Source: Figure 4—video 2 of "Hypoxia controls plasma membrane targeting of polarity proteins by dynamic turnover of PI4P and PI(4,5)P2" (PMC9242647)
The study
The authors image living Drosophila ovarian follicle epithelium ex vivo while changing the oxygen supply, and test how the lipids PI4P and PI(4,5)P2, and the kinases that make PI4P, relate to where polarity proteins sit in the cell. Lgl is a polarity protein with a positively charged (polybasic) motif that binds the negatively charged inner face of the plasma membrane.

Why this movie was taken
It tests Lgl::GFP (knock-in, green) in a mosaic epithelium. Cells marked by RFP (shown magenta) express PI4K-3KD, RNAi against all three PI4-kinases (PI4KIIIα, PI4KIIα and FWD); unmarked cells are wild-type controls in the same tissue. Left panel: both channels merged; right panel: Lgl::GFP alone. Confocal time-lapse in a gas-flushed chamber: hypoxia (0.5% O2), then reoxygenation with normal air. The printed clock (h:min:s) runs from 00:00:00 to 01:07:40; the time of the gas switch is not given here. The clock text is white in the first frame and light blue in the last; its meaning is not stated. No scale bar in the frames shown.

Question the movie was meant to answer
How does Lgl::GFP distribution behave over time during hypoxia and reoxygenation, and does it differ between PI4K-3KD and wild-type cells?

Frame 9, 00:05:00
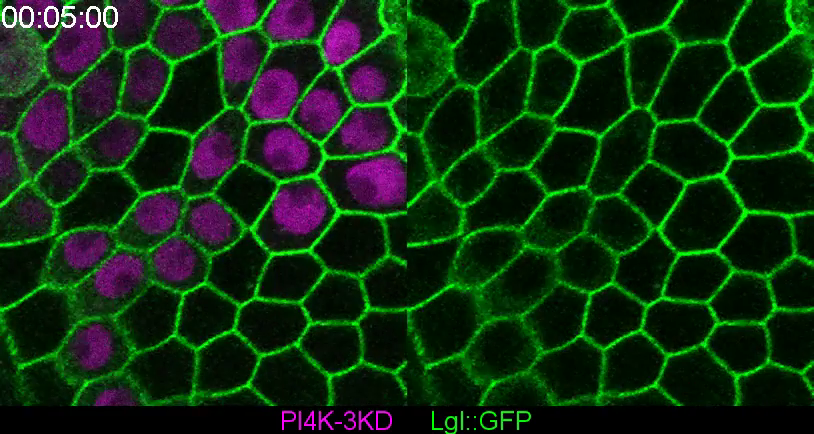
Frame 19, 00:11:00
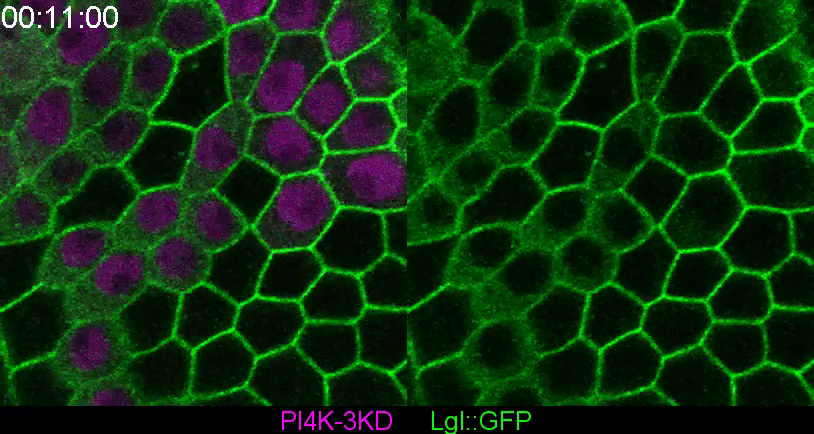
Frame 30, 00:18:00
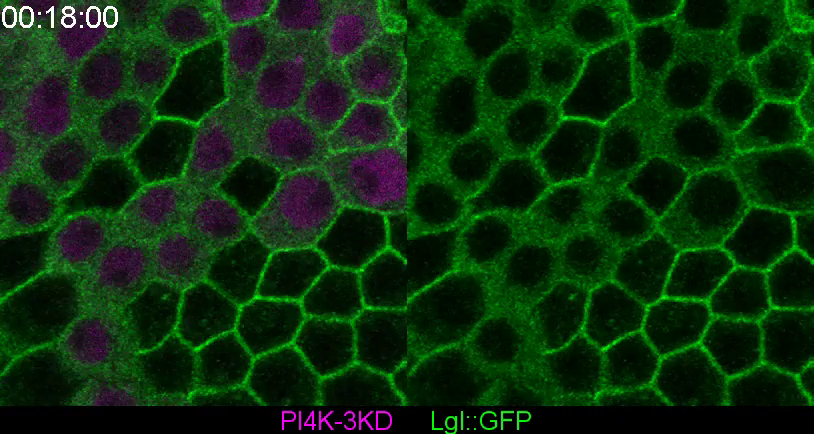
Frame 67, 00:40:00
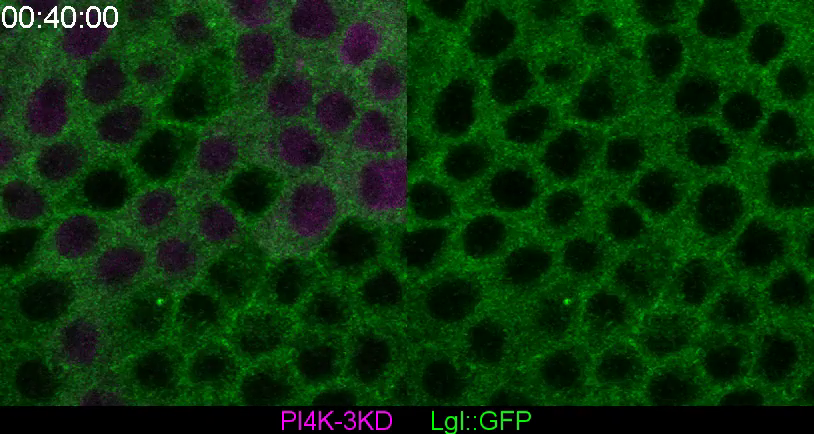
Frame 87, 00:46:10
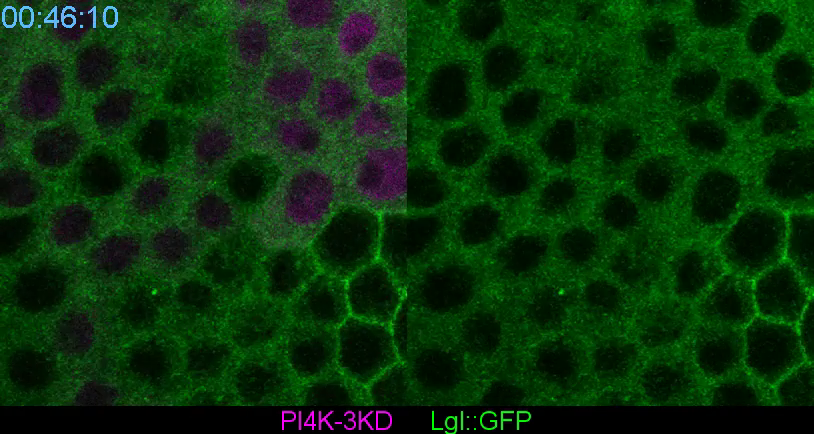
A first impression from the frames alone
The nuclear RFP clone marker leaves the nucleus in hypoxia and is re-imported after probable reoxygenation, from right to left. Seen: RFP is strongly nuclear at 00:00, evens out between nucleus and cytosol by about 15-18 min, and stays spread through 45 min. Right-hand nuclei refill from about 47:00, inner ones over the following minutes, and left ones last. Bleaching cannot change and then restore a nucleus-to-cytosol ratio. Established: import of nuclear cargo depends on the RanGTP gradient and so on cellular energy. Inference: the marker works as an unplanned cell-by-cell report of import or energy state in the same movie as Lgl. The background does not mention it. RFP marks only knockdown cells, so PI4-kinase loss could itself contribute.

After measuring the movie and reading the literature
Clone marker leaves nuclei in hypoxia, then returns
In fly ovary tissue starved of oxygen, the red protein that marks the knockdown cells drains out of the nucleus and returns cell by cell once air is restored (15 of 15 measured cells refill), which suggests, without proving it, that nuclear import stops when the cells run short of energy.

The red protein that marks PI4K-3KD cells starts in the nucleus, spreads into the cytosol over the first 15-20 minutes of hypoxia, and goes back after air returns at about 45 minutes. Of 15 tracked cells, 14 lost more than half of their nucleus-to-cytosol ratio and all 15 regained it; the median went 5.4, 1.4, 4.8. Lgl stayed out of the same nuclei throughout, so the masks were in place and the envelope was intact. Some red signal is lost to bleaching or focus, which cannot empty and then refill a nucleus.

The cause is not tested. No clone carries this RFP without RNAi, and ATP was not imaged together with RFP. What can be said is that four of four other movies show the same behaviour with four knockdown targets (two of them with few well-tracked cells), and so do stills of PI4K-2KD cells, whose lipids behave almost normally. The authors' ATP sensor in this tissue falls and recovers on a similar time scale. The likeliest account is that import stops when energy falls and a small marker leaks out. Reversible loss of import on ATP depletion is known in cultured cells, so this is a new case of a known kind.

The order of return mostly follows a wave from right to left that unmarked cells share. In the ten cells where Lgl's return to the membrane was large enough to time, it followed RFP in ten of ten, by a median of 3.3 minutes, at any threshold. Without that cut the count is 10 of 13, and by cytosolic clearing of Lgl 7 of 9, so the order is usual rather than universal. Knockdown cells as a group do not re-import later than their position predicts (median 0.0 minutes), which fits the authors' view that their delay concerns Lgl rather than general recovery. The order of loss in hypoxia depends on how Lgl is measured, so I make no claim there.

Four cells are exceptions. They re-import at 61-62 minutes, 5-11 minutes later than the unmarked cells' wave predicts, against a largest model error of 3.1 minutes. They had about six minutes of import before the movie ended, so failure to recover Lgl may partly be lateness. Why they are late is unknown.

The source's Figures 2-6 show the redistribution in their stills; no plot measures it, and the text searched does not mention it. Nuclear RFP in control clones, imaged beside an ATP sensor, would decide.

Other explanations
1. PI4-kinase/lipid loss is itself the main cause of RFP release: about 5%. Against: same in PI4K-2KD stills with near-normal lipid behaviour and in rbo and ttc7 RNAi. All are RNAi cells, so a general RNAi/GAL4 effect is not excluded by a clean control.
2. Bleaching, focus, display scaling: under 3% as the cause; some signal loss is real.
3. Envelope rupture: about 2%, since Lgl stays excluded at N/C about 0.3. A change in pore permeability rather than stopped import: about 8%, not separable here.
4. Release from a nuclear binding site, or pH effects on RFP: about 5%, untested.
5. For the order only: uneven reoxygenation across the field explains most of it (unmarked cells show the same gradient), but not the four late cells.

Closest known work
PMC11455965 (opened) is the nearest: in breast cancer cells, azide plus deoxyglucose reversibly lowers nuclear import of CapG-GFP (FRAP, 3 cells), and it cites Miyamoto et al. for ATP depletion impairing transport through loss of RanGTP. Same: reversible energy dependence of import in live cells. Differs: drug not hypoxia, FRAP of a shuttling protein, cultured cells.
PMC9242647 (opened, the source): same movies, no analysis of RFP.
PMC4375889 (search listing only): Ran and importin-beta tune pore permeability.
From memory, not opened: the yeast NLS-GFP import assay using metabolic poison and washout.
Left as new: the effect in living fly epithelium under hypoxia, cell-by-cell timing against Lgl, and four late-importing knockdown cells. Ten searches found no report of it, but they match only titles and abstracts.

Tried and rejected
First tracking run returned nothing; replaced. A fixed disc/ring diluted N/C (2.8 to 1.2 to 2.3); replaced by per-cell nuclear radii.
Results against my reading: RFP and Lgl return times correlate weakly over 13 fitted cells (rho 0.46, p=0.12); RFP-before-Lgl holds in 10 of 13 without an amplitude cut and 7 of 9 by cytosolic clearing. In the cut-off analysis five cells are lost; the cut was set after I had seen the data.
Order of LOSS in hypoxia is unresolved: RFP half-loss is later than membrane Lgl loss in 11 of 15 cells (median +4.2 min) but later than cytosolic Lgl rise in only 6 of 15 (median -1.2 min). My earlier statement that the marker leaves after Lgl is withdrawn.
A check ended in a script error after printing the per-cell table; the summaries were redone in a check. Times between annotated frames are interpolated. My earlier draft counted nine searches; there were ten.

